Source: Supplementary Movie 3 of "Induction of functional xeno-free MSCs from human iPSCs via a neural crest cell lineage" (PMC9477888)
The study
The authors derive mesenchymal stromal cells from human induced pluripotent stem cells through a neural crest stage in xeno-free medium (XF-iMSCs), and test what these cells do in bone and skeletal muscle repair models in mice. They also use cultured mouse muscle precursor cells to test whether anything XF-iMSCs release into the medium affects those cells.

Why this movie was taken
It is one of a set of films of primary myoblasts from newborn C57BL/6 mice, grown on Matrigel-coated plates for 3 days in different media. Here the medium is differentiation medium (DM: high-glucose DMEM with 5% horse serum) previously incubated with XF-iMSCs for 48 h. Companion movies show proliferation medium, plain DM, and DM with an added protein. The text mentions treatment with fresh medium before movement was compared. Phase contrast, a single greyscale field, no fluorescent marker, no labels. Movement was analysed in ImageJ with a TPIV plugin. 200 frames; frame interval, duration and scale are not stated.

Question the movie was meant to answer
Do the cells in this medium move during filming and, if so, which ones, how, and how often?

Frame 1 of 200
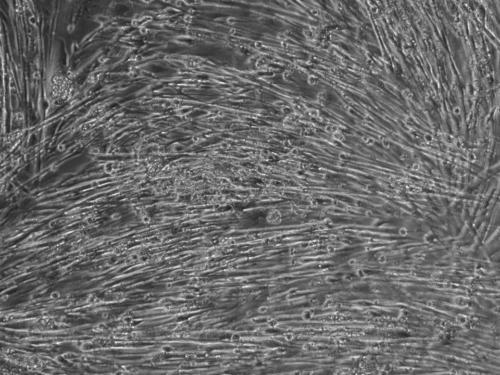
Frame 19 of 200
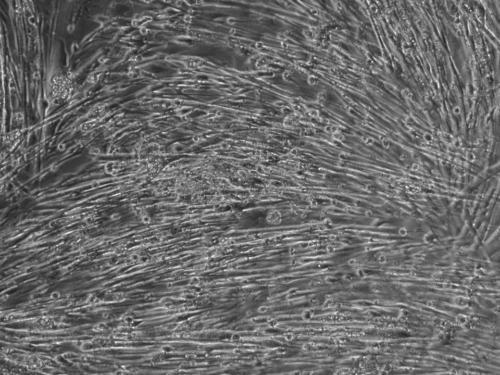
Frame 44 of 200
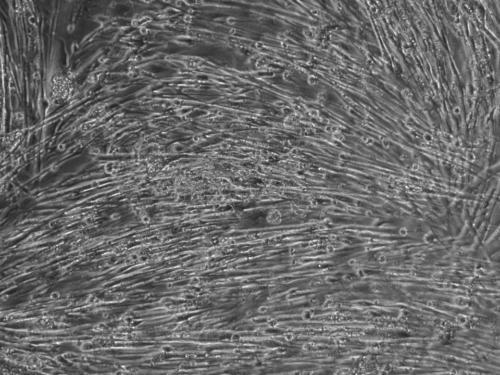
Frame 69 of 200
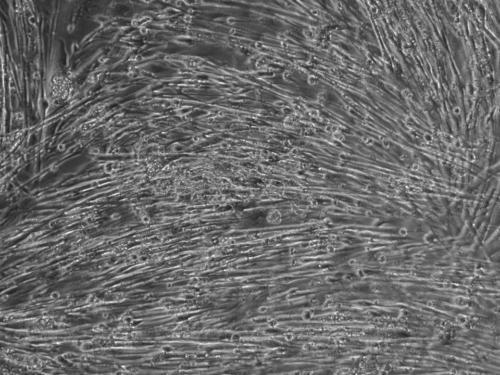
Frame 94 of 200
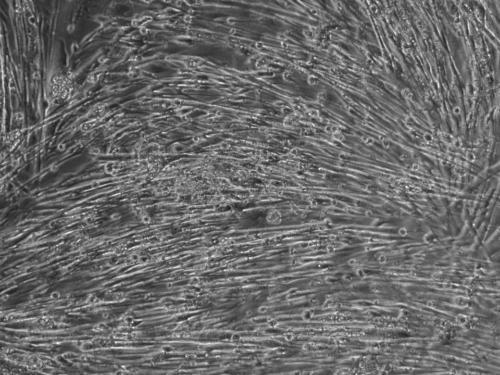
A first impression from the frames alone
One bundle drops about every second beat at the fast rate but follows every separate contraction later. Seen in frames: the band below the gap contracts at 46, 50, 56 and 64 but stays relaxed at 53, 60 and 67, and it misses 22, 32 and 43; in all it follows 14 of about 22 early pulls. Once contractions are separate it joins each episode. It can therefore contract, and it is not simply dragged. Established knowledge: excitable tissue driven near its refractory limit, or through a weak junction, shows 2:1 block. Inference: bundles differ in refractory period or coupling, so the culture acts as several excitable units linked imperfectly. Rate-dependent block between bundles in a nerve-free myotube culture seems worth following up, although I cannot say that it is undescribed.

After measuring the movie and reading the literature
One muscle band drops beats at fast rates
In one film of a nerve-free sheet of mouse muscle cells that twitch together, one sharply bounded band skipped 8 of 22 twitches while the sheet beat fast, but joined 13 or 14 of 14 later, mostly slower twitches of its neighbours; why it skipped is untested.

Mouse myotubes in this dish, without nerves, contract as a nearly synchronous sheet. For about 80 frames they beat every 3-4 frames, with one longer pause; later, episodes are mostly separate, often about seven frames apart. Within the sheet one curved band, below the hole and the central band, keeps a different rhythm.

What is untested comes first. The film shows movement only. No voltage, calcium, pacing or coupling test exists, the companion films do not beat fast enough to repeat the case, and this is one band in one film.

What is seen is firm. The band emerges without drawn outlines: in the third motion component, in a map of slow-period power, and as one of four clusters from a second flow method. While the surround makes 22 early beats, the band makes 14. At 8 of 8 misses it goes on relaxing, with no upstroke, while tissue above and below contracts. So the reader's refuting conditions, hidden shortening and passive dragging, are not met. Two corrections are needed. The usual pattern is two beats followed and one dropped, with a 2:1 stretch near 52-67. And later the band follows 14 of 14 beats of the strip below but 13 of 17 central pulls; most of the extra central pulls are skipped by the surround too, so skipping is not peculiar to the band.

The likely cause, at about 70%, is that activation fails to enter or re-excite the band at short spacing. Its beats are locked to the surround's phase (p = 0.0002), so it is not a separate slower pacemaker. But the support for rate dependence is moderate. Drops are commoner after short driver intervals (p = 0.04 to 0.14 by reference), fast beats all come early in the film, and within the fast run the driver's interval does not predict the dropped beat. Recovery time since the band's own last beat does separate them, but partly by construction. Growing delay, as in Wenckebach conduction, appears in 4 of 5 cycles (p = 0.19): a hint only. Failed calcium release after a normal action potential would look the same.

The paper reports more frequent contraction, one vector map and total movement; its supplement adds no trace. Coupled nerve-free myotubes with failed invasion are known (PMC5095645). What is left as new is ratio dropping by a whole band. Paced voltage and calcium imaging, with and without gap-junction block, would decide.

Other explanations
1. Band fires electrically at every beat but calcium release or contraction fails: about 15%. Not excluded; needs voltage and calcium.
2. A change with time (for example recovery of the band after fresh medium) rather than beat rate: about 10%. Not excluded, since fast beats come first; against it, the late short second pulls are also skipped.
3. Independent pacemaker with a chance ratio: about 3%. Against: phase-locking and following through irregular pauses.
4. Passive dragging: about 1%. Against: the band relaxes while both flanks contract. Stretch as the trigger of followed beats is not excluded and counts as a form of weak coupling.
5. Hidden contraction in a still-shortened band: under 1%. Against: mostly 0.2-0.5 of maximum and falling, no upstroke at 8 of 8.
6. Aliasing (surround beats every 3.1-4.0 frames): under 1%. Relaxation time constants are mostly 1.2-2.5 frames (one 3.95), and neighbours in the same frames are the control. Splice, drift or focus: under 1%.

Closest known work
NEAREST, opened in passages: PMC5095645. Primary rat myotubes without neurons fire concomitant bursts; subthreshold potentials are explained as action potentials of coupled, partly fused neighbours, or at branch points, that fail to invade. Same: nerve-free coupled myotubes with transmission failure. Differs: electrical recording of single cells; no 3:2 or 2:1 dropping by a whole band in passages read.
PMC6190753 (opened in passages): primary muscle cultures synchronise across a chip, spikes start at several origins and propagate through the whole culture; separate units not resolved; no block in passages read.
PMC5760720 (opened in passages) and PMC7411013 (opened in passages): spontaneously contracting myotubes; no dropped beats in passages read.
PMC11390567 (abstract only): cardiac Wenckebach and 2:1 block, same rhythm class in heart.
LEFT AS NEW: a contraction record of one tissue-scale band dropping beats in 3:2 and 2:1 ratios beside bands that follow. Ten searches gave no such report; they cover titles and abstracts of open papers only.

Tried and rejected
Rejected: chance-ratio oscillator, aliasing, dragging and hidden contraction, repeated frames or drift. Came out against or weak: driver interval does not predict early drops (AUC 0.38-0.62); short-versus-long test p = 0.14 for the surround; delay growth sign test p = 0.19; late count against the centre 13 of 17; delay-recovery correlation reference-dependent. A check returned nothing and was replaced by a check. The frame interval is unknown, so no rate in seconds.

